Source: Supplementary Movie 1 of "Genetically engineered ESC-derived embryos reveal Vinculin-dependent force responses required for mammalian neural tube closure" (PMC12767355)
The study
The authors inject mouse embryonic stem cells (ESCs) into early host embryos to obtain embryos derived almost entirely from those cells, and use control and Vinculin-mutant embryos to ask what the junction-actin linker protein Vinculin does in the developing midbrain.

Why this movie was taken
It is the control for live imaging of cell behaviour. The embryo comes from unedited ESCs expressing GFP-Plekha7, an adherens junction marker that outlines the apical borders of cells, injected into a GFP-negative host. The lateral midbrain neural plate is filmed en face in cultured embryos, immediately before or during early neural fold elevation (2-5 somites). Single panel, inverted greyscale: dark means more GFP. Maximum intensity projections, anterior up, one frame every 6 min for 3 h. Scale bar 10 µm.

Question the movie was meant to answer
How do the apical outlines, arrangement and junctions of neural plate cells behave over three hours in a control embryo?

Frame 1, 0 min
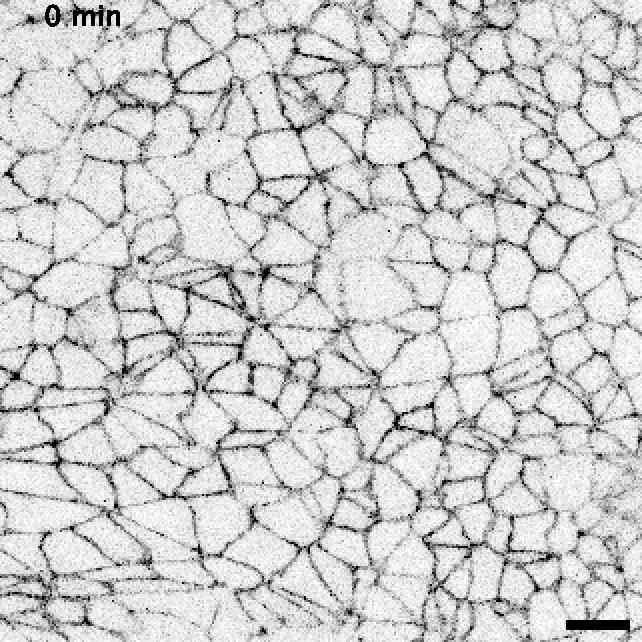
The lateral midbrain neural plate is a pseudostratified epithelium seen here from its apical side, where each cell is ringed by adherens junctions. In these junctions cadherins bind neighbouring cells and catenins couple them to contractile actomyosin. Plekha7 joins this complex through p120-catenin, so GFP-Plekha7 traces apical borders but does not measure tension. From other work, lateral midbrain cells constrict their apices during fold elevation, and Vinculin reinforces the cadherin-actin link when α-catenin is stretched open. Junctions must therefore hold under rising pull while cells shrink, divide and exchange neighbours. This control sets the baseline for judging Vinculin loss.

At the start the sheet is continuous, with borders closing around nearly every cell and no obvious gaps. Apices vary greatly, from a few micrometres to over 10 µm across, so constriction, if under way, is not uniform. Plekha7 is concentrated at many vertices and around some small apices, while several broad, rounded cells have faint borders; these are probably rounding for mitosis, which occurs apically in this tissue. Posteriorly, many cells on one side are stretched mediolaterally, suggesting anisotropic tension or recent rearrangement. Some vertices gather several cells, a possible sign of neighbour exchange. One frame cannot show which cells are shrinking or dividing.

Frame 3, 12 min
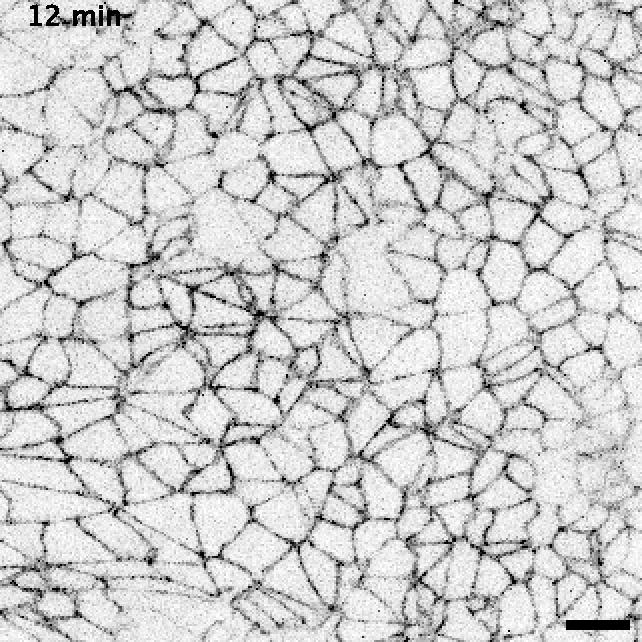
The sheet is narrowing mediolaterally while its junctional network stays connected. Cells on opposite flanks move about 1-3 µm toward each other, with much less displacement in between, so drift alone cannot explain it. Distributed apical constriction or early cell rearrangement could draw the tissue in, but tilting of the fold would also foreshorten it in projection.

Individual apices do not follow one program. One pale cell, anterior to the crowded cluster with strong Plekha7, changes from pear-shaped to broader and rounder, probably in preparation for mitosis. A large rounded apex farther anterior gives way to smaller, irregular outlines within 12 min; division is plausible, but no clear cleavage furrow is resolved. Most cells keep recognisable shapes and neighbours, and the multicellular vertex beside the cluster persists, so any exchange there is slower than this interval. The elongated posterior cells have not relaxed, consistent with sustained anisotropic stress, though Plekha7 cannot measure it.

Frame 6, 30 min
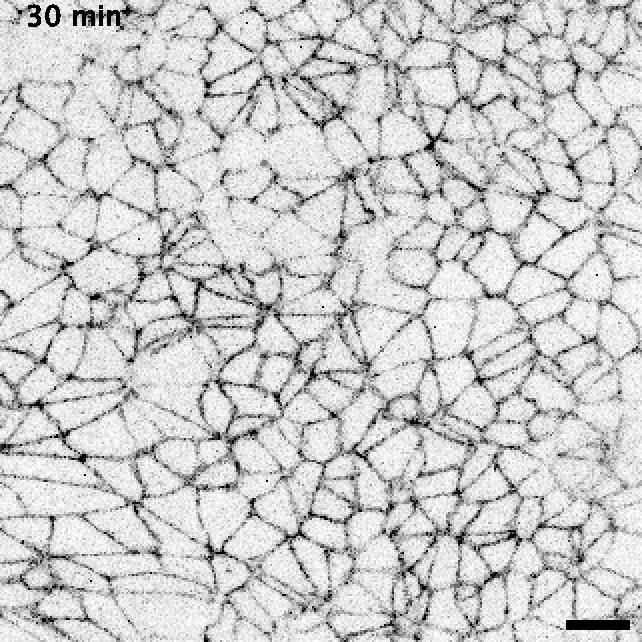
The neural plate keeps drawing together mediolaterally, by a further 5% in 18 min, while individual apices grow and shrink within it. Most cells on both flanks move about 1-2 µm toward the centre, and the tissue shortens only about 1% along the anteroposterior axis, so compaction is strongly anisotropic. Fold tilting could still contribute.

Single junctions strengthen and weaken inside this sheet. Posterior to the crowded cluster, a thin border between two neighbouring apices loses about three quarters of its Plekha7 signal after 12 min, leaving one pale territory about 12 µm across. A cell rounding for mitosis, with its junctional belt stretched thin, could do this. Nearer the opposite flank the reverse happens: a faint border already crossing a tall pale apex strengthens about fourfold, which fits a young daughter-daughter junction maturing, though the division itself was not seen. The rounding cell noted earlier now shows faint internal borders, so it too may have divided.

Neighbours accommodate this without gaps: beside a shrinking pale apex, a small curled cell opens into a wider polygon. The multicellular vertices persist, so neighbour exchange there is slow or stalled.

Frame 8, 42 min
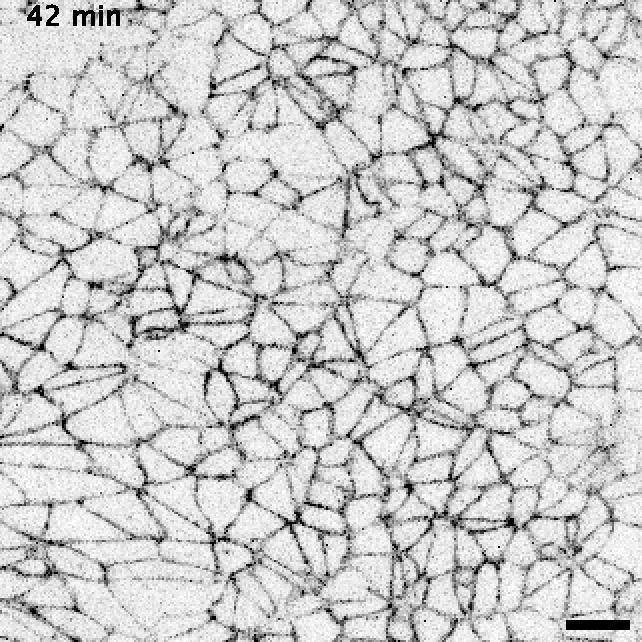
Broad, pale apices are giving way to smaller outlined ones, and the sheet closes over their space without a visible break. In the midfield, a large pale apex has narrowed to a strip crossed by faint borders, while the dome-shaped cell beside it rounds out. This timing suits exit from mitosis, though no furrow or daughter pair is resolved. Anterior to the crowded cluster, pale apices also regain clearer subdivisions.

Posterior to the cluster, the swollen cell loses its smooth rounded outline by 42 min and faint borders cross its territory. That territory stays broad, and the border lost earlier has barely recovered, so this cell has not yet given back its apical space. Plekha7 is stronger along the adjacent lens-shaped cell and the cluster's edge, perhaps because those junctions shorten and concentrate it.

Posterior cells now shift about 2 µm anteriorly while many anterior landmarks barely move, so the tissue shortens by nearly 3% along this axis and by only about 1.5% mediolaterally. Because both axes have now shortened, tilting about one axis is a poorer explanation and apical constriction a better one, though curvature and tilt can still contribute. Several strong multicellular vertices persist, with no clear resolution into new junctions.

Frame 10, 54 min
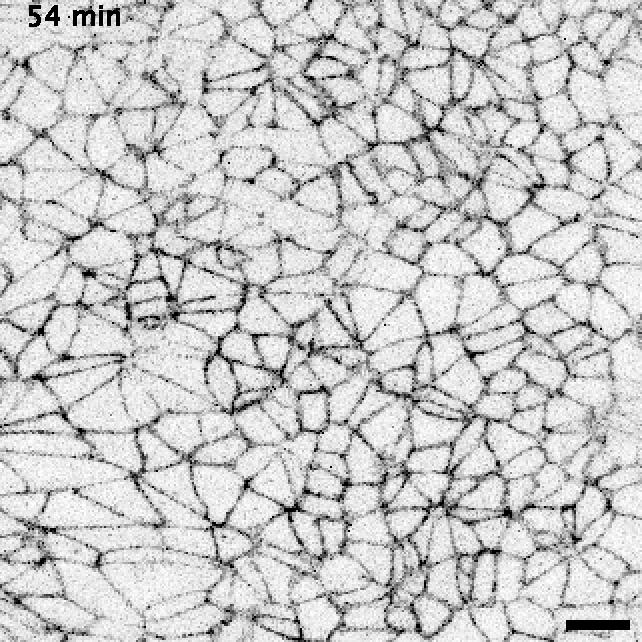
The neural plate stops narrowing mediolaterally but keeps shortening along the anteroposterior axis, while cells redistribute apical area among themselves. Much of the movement is a shared anterior shift, probably tissue movement or drift. Posterior cells move about 2 µm, however, and anterior landmarks on average only about 1 µm, so the tissue between them shortens by roughly 2%. Apical constriction or a change of tissue curvature could cause this.

In the posterior midfield, a crumpled group of small cells settles into a ladder of compact apices. Its curled internal borders become clearer, straighter cross-junctions, mostly by 48 min. Recent daughters re-forming tight junctional belts, or slack borders coming under tension, could both produce this. Crowded cells in the strong Plekha7 cluster also open into separate rungs, though one small curled apex remains.

A nearby rectangular cell gains a stronger Plekha7 outline without obvious shrinkage, so junction shortening alone need not explain enrichment. The territory of the former rounded cell remains broad and faint, so its junctions are slow to recover. Prominent multicellular vertices stay connected, without clear resolution.

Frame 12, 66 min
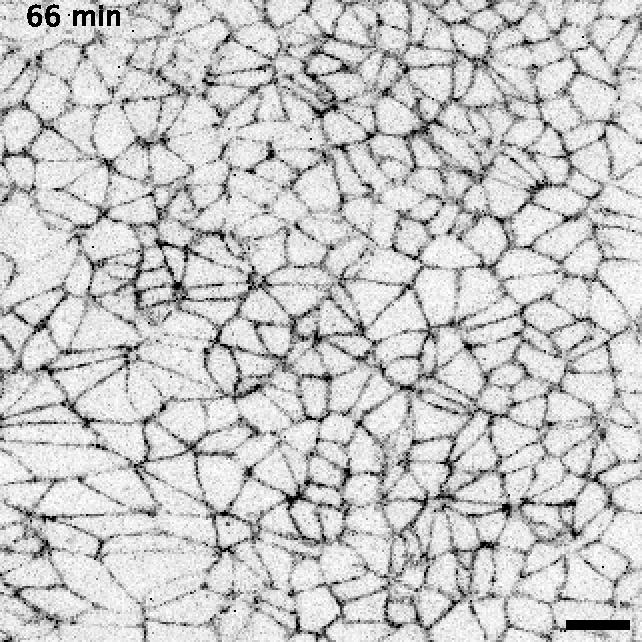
The neural plate resumes drawing inward, mainly from one flank: cells around the crowded Plekha7-rich cluster shift about 1 µm toward the centre, while many on the opposite flank barely move mediolaterally. Posterior cells again shift 1-2 µm anteriorly; fold tilting or drift could contribute.

Beside the cluster, junctions now remodel visibly. A short border separating two vertices shrinks until several cells meet at one Plekha7-rich point, mostly after 60 min. This resembles rosette formation, probably driven by local actomyosin contraction, but no new junction yet shows completed neighbour exchange. So not all of the network's vertices are stalled, as my earlier notes might suggest.

The cluster's curled apex first opens, then a straighter border crosses there with faint crumpled membrane beside it; flattening under tension or rearrangement could explain this. The former rounded cell's territory narrows by roughly 1 µm and remains faintly subdivided. On the moving flank, a broad apex looks paler, possibly rounding for mitosis. The sheet stays continuous throughout.

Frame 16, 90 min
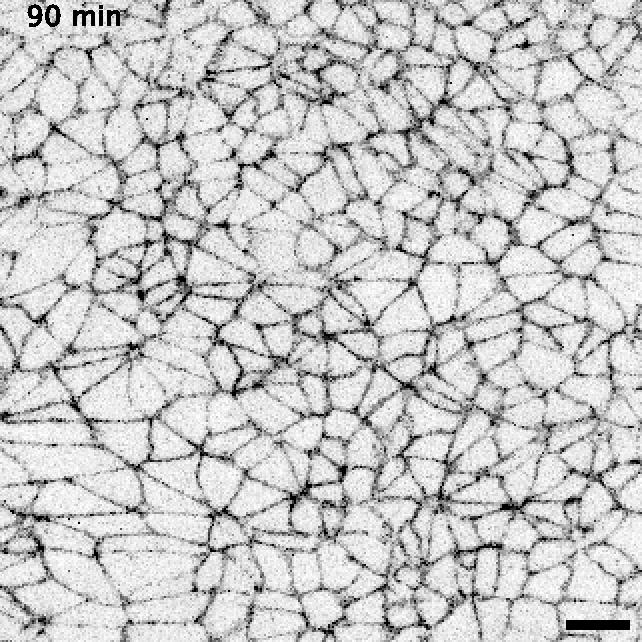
The neural plate has almost stopped compacting, while its junctions keep rearranging locally. Cells around the crowded Plekha7-rich cluster move only 0.5-1 µm further toward the centre. The stretched posterior cells on the same flank move 1-2.5 µm outward, so this flank is not drawn in as a unit: it narrows anteriorly and spreads posteriorly. Pulling from beyond the field or tissue rotation could do this.

Anteriorly, borders line up end to end into a Plekha7-rich chain, with slender cells set side by side across it. This resembles a multicellular actomyosin cable or a rosette forming, in which shared contraction would pull many cells toward one line, but Plekha7 does not report myosin.

Within the cluster, the rungs tilt and thin into slender apices, and its crumpled posterior edge opens into clearer borders. The rosette-like vertex beside it persists without a clear new junction, so neighbour exchange remains unfinished.

Toward the midfield, a broad, faint-bordered apex appears by 72 min and persists, probably a cell rounding for mitosis. The pale apex on the moving flank shows no clear division. In the former rounded cell's territory, borders now radiate more clearly from one vertex, suggesting junctions are strengthening there. The sheet remains continuous.

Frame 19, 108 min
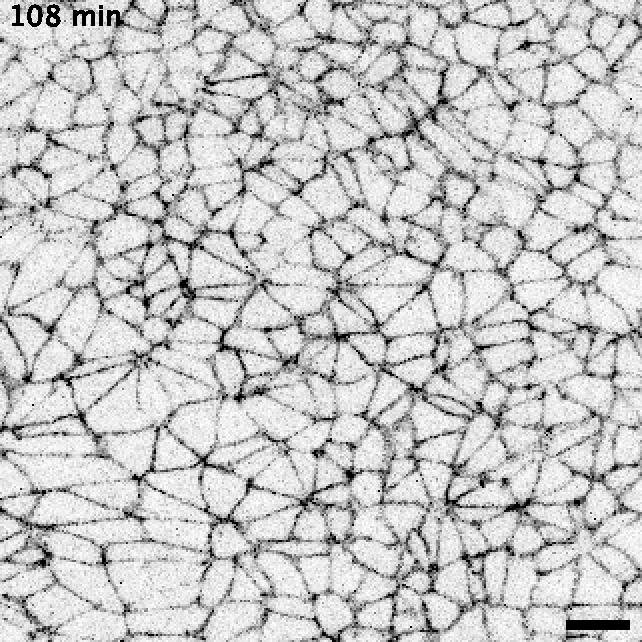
The neural plate stops narrowing over this interval, while local junction remodelling continues. Cells on both flanks shift about 1 µm the same way mediolaterally and the flank carrying the Plekha7-rich cluster moves about 1-1.5 µm posteriorly. Spacing changes by less than 1%, so this is mostly whole-tissue movement or drift.

The strongest change is anterior. The chain of aligned borders thickens, and the area of dense Plekha7 along it roughly doubles by 102 min, more than in the field as a whole, while slender cells stand across it on both sides. Coordinated contraction along a shared line would explain both the alignment and the enrichment.

In the posterior midfield, thin borders subdivide the apices fanning anteriorly from a strong multicellular vertex, most clearly from 102 min. Division, or slack junctions becoming taut, could produce this. The vertex itself condenses from an elongated Plekha7 patch toward a point, probably as short junctions contract. A neighbouring multicellular vertex instead loosens on one side into a faint, fuzzy patch.

The broad apex near the midfield loses its smooth outline at 96 min and its space passes to its neighbours, with a small round one widening; mitotic exit is plausible, but no daughter pair is resolved. Posterior cells remain stretched, and the sheet stays continuous.

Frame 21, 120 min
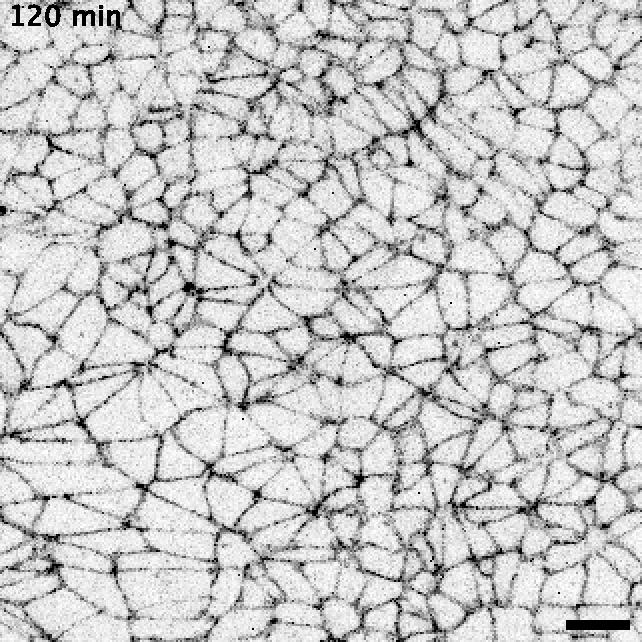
The neural plate gives a little rather than narrowing. On the flank carrying the crowded cluster, the cluster shifts about 1 µm posteriorly and cells farther back 1-1.5 µm, while anterior cells move less, so the tissue lengthens by about 1% along this axis. The posterior rows also widen slightly mediolaterally. Relaxation, pulling from beyond the field or fold tilt could all contribute, but steady convergence does not fit.

At the cluster, Plekha7 gathers into a compact spot at the main vertex, probably as short junctions contract. The opposite end of the fan of slender cells does the reverse: its meeting point blurs by 114 min, then separates into border ends about 2-3 µm apart. This may be a multicellular vertex starting to resolve, though no clear new junction spans it.

The anterior chain of aligned borders gathers toward one dominant multicellular focus, with slender cells radiating from it, as if its shared borders were shortening into a rosette.

In the posterior midfield, the border linking two strong vertices becomes thicker, while a small apex beside it develops curled, fuzzy edges, suggesting local compression or slack. The surrounding network remains connected.

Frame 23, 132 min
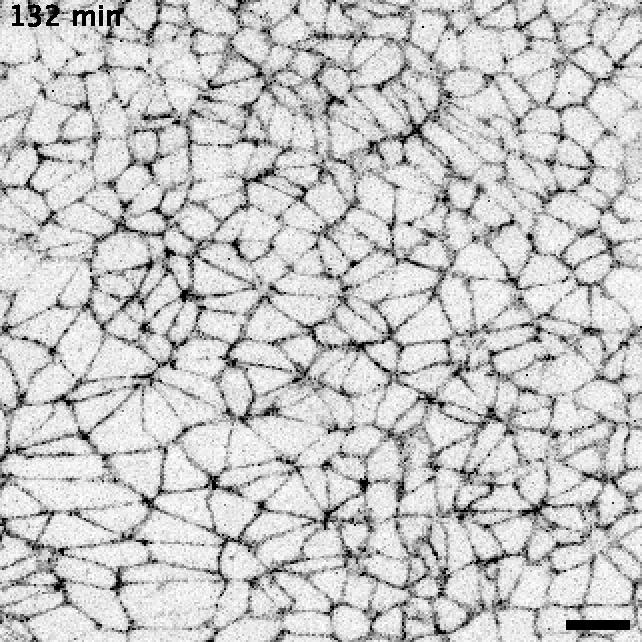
The neural plate relaxes slightly rather than narrowing, lengthening by about 1% on each axis. Anteriorly, cells on the cluster flank shift about 1 µm outward while the opposite flank stays nearly still or moves slightly outward, so the sheet widens there; farther back its width barely changes. Cells behind the cluster again move about 2 µm posteriorly, slightly more than the cluster. Slight tissue rotation or tilt could contribute, and posterior apices remain stretched.

The fan's loosened vertex stays open: its border ends remain about 2-3 µm apart around a faint, blurred centre, with no distinct border yet bridging them. The cells there are held in an unresolved arrangement, neither re-forming one tight vertex nor completing an exchange. The strong Plekha7 spot at the fan's other end becomes less prominent, suggesting local enrichment can fluctuate without rearrangement.

In the posterior midfield, the thickened border shortens by about 1 µm and Plekha7 focuses at one end, consistent with local contraction. The fan of thin-bordered apices behind the cluster keeps its borders, supporting lasting junctions rather than transient slack. No breaks appear.

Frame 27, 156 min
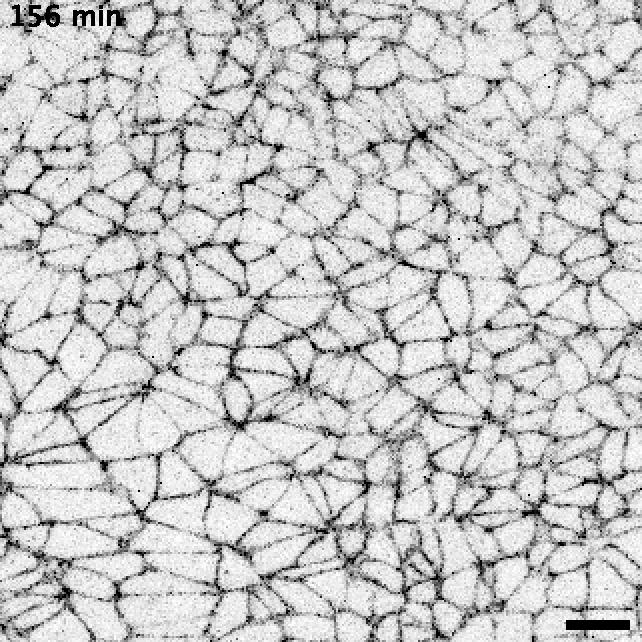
The neural plate holds its width while one group of cells begins to change neighbours. Most landmarks shift posteriorly by about 0.5-2 µm with little change in spacing, so drift or whole-tissue movement explains this better than constriction.

Beside the crowded cluster, the fan's open vertex starts to resolve. By 150 min a thin border, nearly 3 µm long, bridges the gap that had separated the border ends, and it is still there at 156 min. It joins a slender fan cell to the apex anterior to it. The fan cell next to it, whose wall against a triangular neighbour had earlier collapsed into this vertex, is now closed off at its tip by a curved, Plekha7-rich border. Loss of one contact followed by gain of another is what neighbour exchange through a rosette would produce, provided the new border persists.

The cluster itself is loosening: the Plekha7 spot at its posterior vertex fades by 150 min as a slender apex there becomes broader and paler. Rounding for mitosis, or easing contraction, could stretch those junctions.

In the posterior midfield, the border that shortened earlier lengthens by about 1-2 µm and its vertices weaken, so that contraction was reversible. Toward the opposite flank, a slender apex opens into an oval with a stronger outline. Posterior cells stay stretched, and the network remains connected.

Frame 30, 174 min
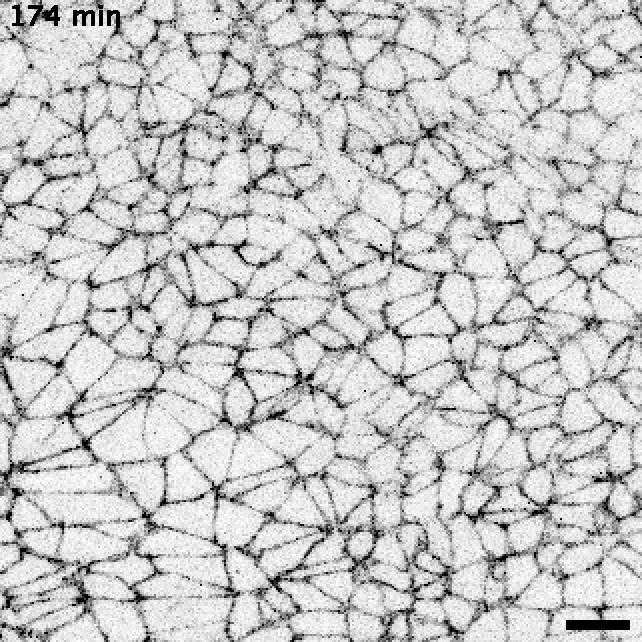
The neural plate completes a local neighbour exchange while the sheet as a whole keeps its spacing. Beside the crowded cluster, the new border formed at the opened vertex persists in every frame and reaches about 4 µm by 162 min. The slender fan cell and the apex anterior to it now share a lasting contact, and the fan cell next to them has lost its old one with the triangular cell. A multicellular vertex here has therefore resolved into a new junction, without a visible break in the outlines; junctional actomyosin is the probable driver but is not shown.

On the flank with the stretched posterior cells, most cells shift about 1-2 µm toward the centre, and the most posterior by 2-3 µm, while many cells opposite move outward by up to 2 µm. Whole-tissue movement explains much of this, with some local compaction posteriorly. On the midfield side of the stretched cells, a bowed border straightens by 162 min and stays straight, probably as slack is pulled out. The multicellular vertex nearby keeps its radiating borders, so no exchange is completed there.

Just anterior to it, a pale, poorly outlined territory resolves into small, clearly bounded apices by 174 min; junction recovery after division is possible, but no division was seen. The prominent anterior vertex keeps its Plekha7 focus. The sheet stays connected throughout.

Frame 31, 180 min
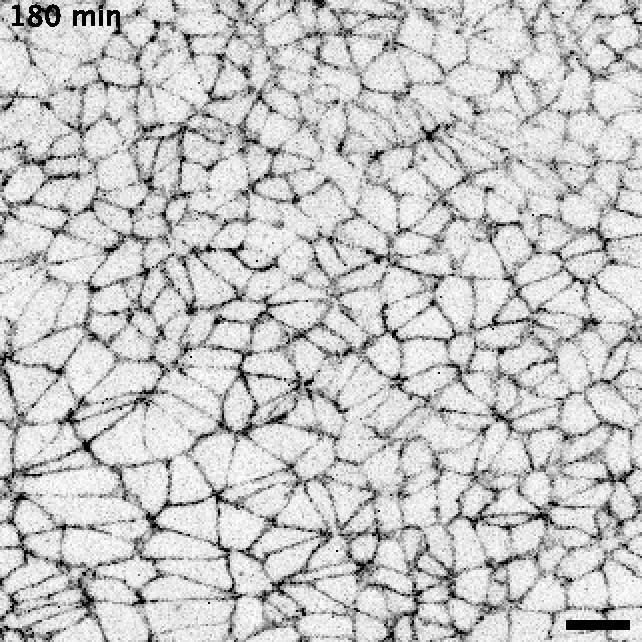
The neural plate ends the three hours as a connected sheet. Most landmarks on both flanks shift posteriorly together by roughly 0.5 µm with little change in spacing, which points to whole-tissue movement rather than a pulse of constriction.

The posterior cells remain stretched mediolaterally, and the lens-shaped apex and its neighbours keep their contacts. In the fan beside them, the inner borders stay thin and become fainter near their shared vertex, while the outer boundary stays strong, so Plekha7 is unevenly distributed even among stable junctions. In the midfield, a hooked border opens into a longer arc along a broad, pale apex, probably as that cell expands or rounds.

The border created by neighbour exchange beside the cluster is still in place, about 4 µm long though paler than when it formed, so the exchange has outlasted the flickering seen at other vertices. The prominent anterior vertex keeps its compact Plekha7 focus.

As a baseline, these control cells remodel individually and often reversibly, compact mainly in the first hour, and can exchange neighbours without visible junction breaks. Whether tension drives these changes is not shown.

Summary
The midbrain neural plate works as a mechanically linked sheet. Adherens junctions, marked by GFP-Plekha7, join the cells' contractile apices, so each cell that shrinks, swells or probably divides must be accommodated by its neighbours. The sheet compacted early: its width fell by about 11% by 30 min and 14% by 72 min, and its anteroposterior length by about 8% by 66 min. Mean apical area fell by about 16–18% over the first 72 min. Compaction then stalled and, from about 108 to 144 min, partly reversed, leaving the sheet about 11% narrower and 5% shorter at 180 min. Later movement was mostly shared by the whole tissue.

Individual apices differed. Among apices that could be followed for 66 min, about half shrank by more than 10% and a quarter grew by more than 10%. Several broad pale territories became subdivided, probably through mitotic exit, though no furrow was resolved. Beside the crowded cluster, a wall between cells collapsed into a rosette-like vertex by 66–72 min, opened at 114 min and resolved into a new border by 150 min, about 4 µm long at 162–180 min. Anteriorly, borders aligned into a Plekha7-rich chain that peaked at 96–108 min. Posterior cells stayed stretched. No lasting gap opened.

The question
Control cells keep a connected junctional network while they compact, change shape individually and occasionally change neighbours. Continuity is clear in every frame. Compaction shows best from 0 to 66 min, the anterior chain at 102 min, and neighbour exchange by comparing 54, 72, 120, 156 and 180 min. Apical constriction is supported because both axes and cell areas shrink, but it is early rather than sustained, and tilt or curvature can mimic part of it in projection. In fixed embryos, lateral midbrain cells constrict over many hours (PMC7655103). One neighbour exchange is well supported; its frequency was not counted. Tension was not measured. The two Vinculin-mutant movies also narrow early, by about 6% and 14% at 72 min, so narrowing alone does not separate them from this control. The severe mutant differs in losing continuous outlines over large patches. One embryo of each cannot settle the cause.

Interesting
1. One multicellular vertex resolves into a new junction over about 80 min, while another beside the stretched posterior cells persists throughout. The persistent one could be a stalled rosette or a stable load-bearing point. The contrast is clear, its mechanical cause speculative. Laser ablation of their borders, with live myosin and Vinculin imaging, would test this.

2. The anterior chain roughly doubles its dense Plekha7 and then fades to its starting level, with slender cells set across it. A transient multicellular actomyosin cable would explain it. The change is clear, the cause uncertain. Live myosin imaging would test it.

3. The fan at the persistent vertex has thin inner borders but a strong outer boundary through 180 min. The inner borders could be young daughter junctions, or carry less Plekha7 because load differs. Sparse lineage labelling, plus E-/N-cadherin and phospho-myosin staining, would separate these. Residual GFP-negative host cells could also weaken borders and should be excluded with a host marker.

4. Broad apices have faint outlines, and clearer borders later cross several of their territories. In mouse midbrain, mitotic cells have the largest apices (PMC10570144), and mitosis may dilute or remodel Plekha7, creating temporarily weaker junctions. Confidence is moderate. Imaging a chromatin marker with Plekha7 and a membrane marker would show whether Plekha7 loss exceeds stretching.

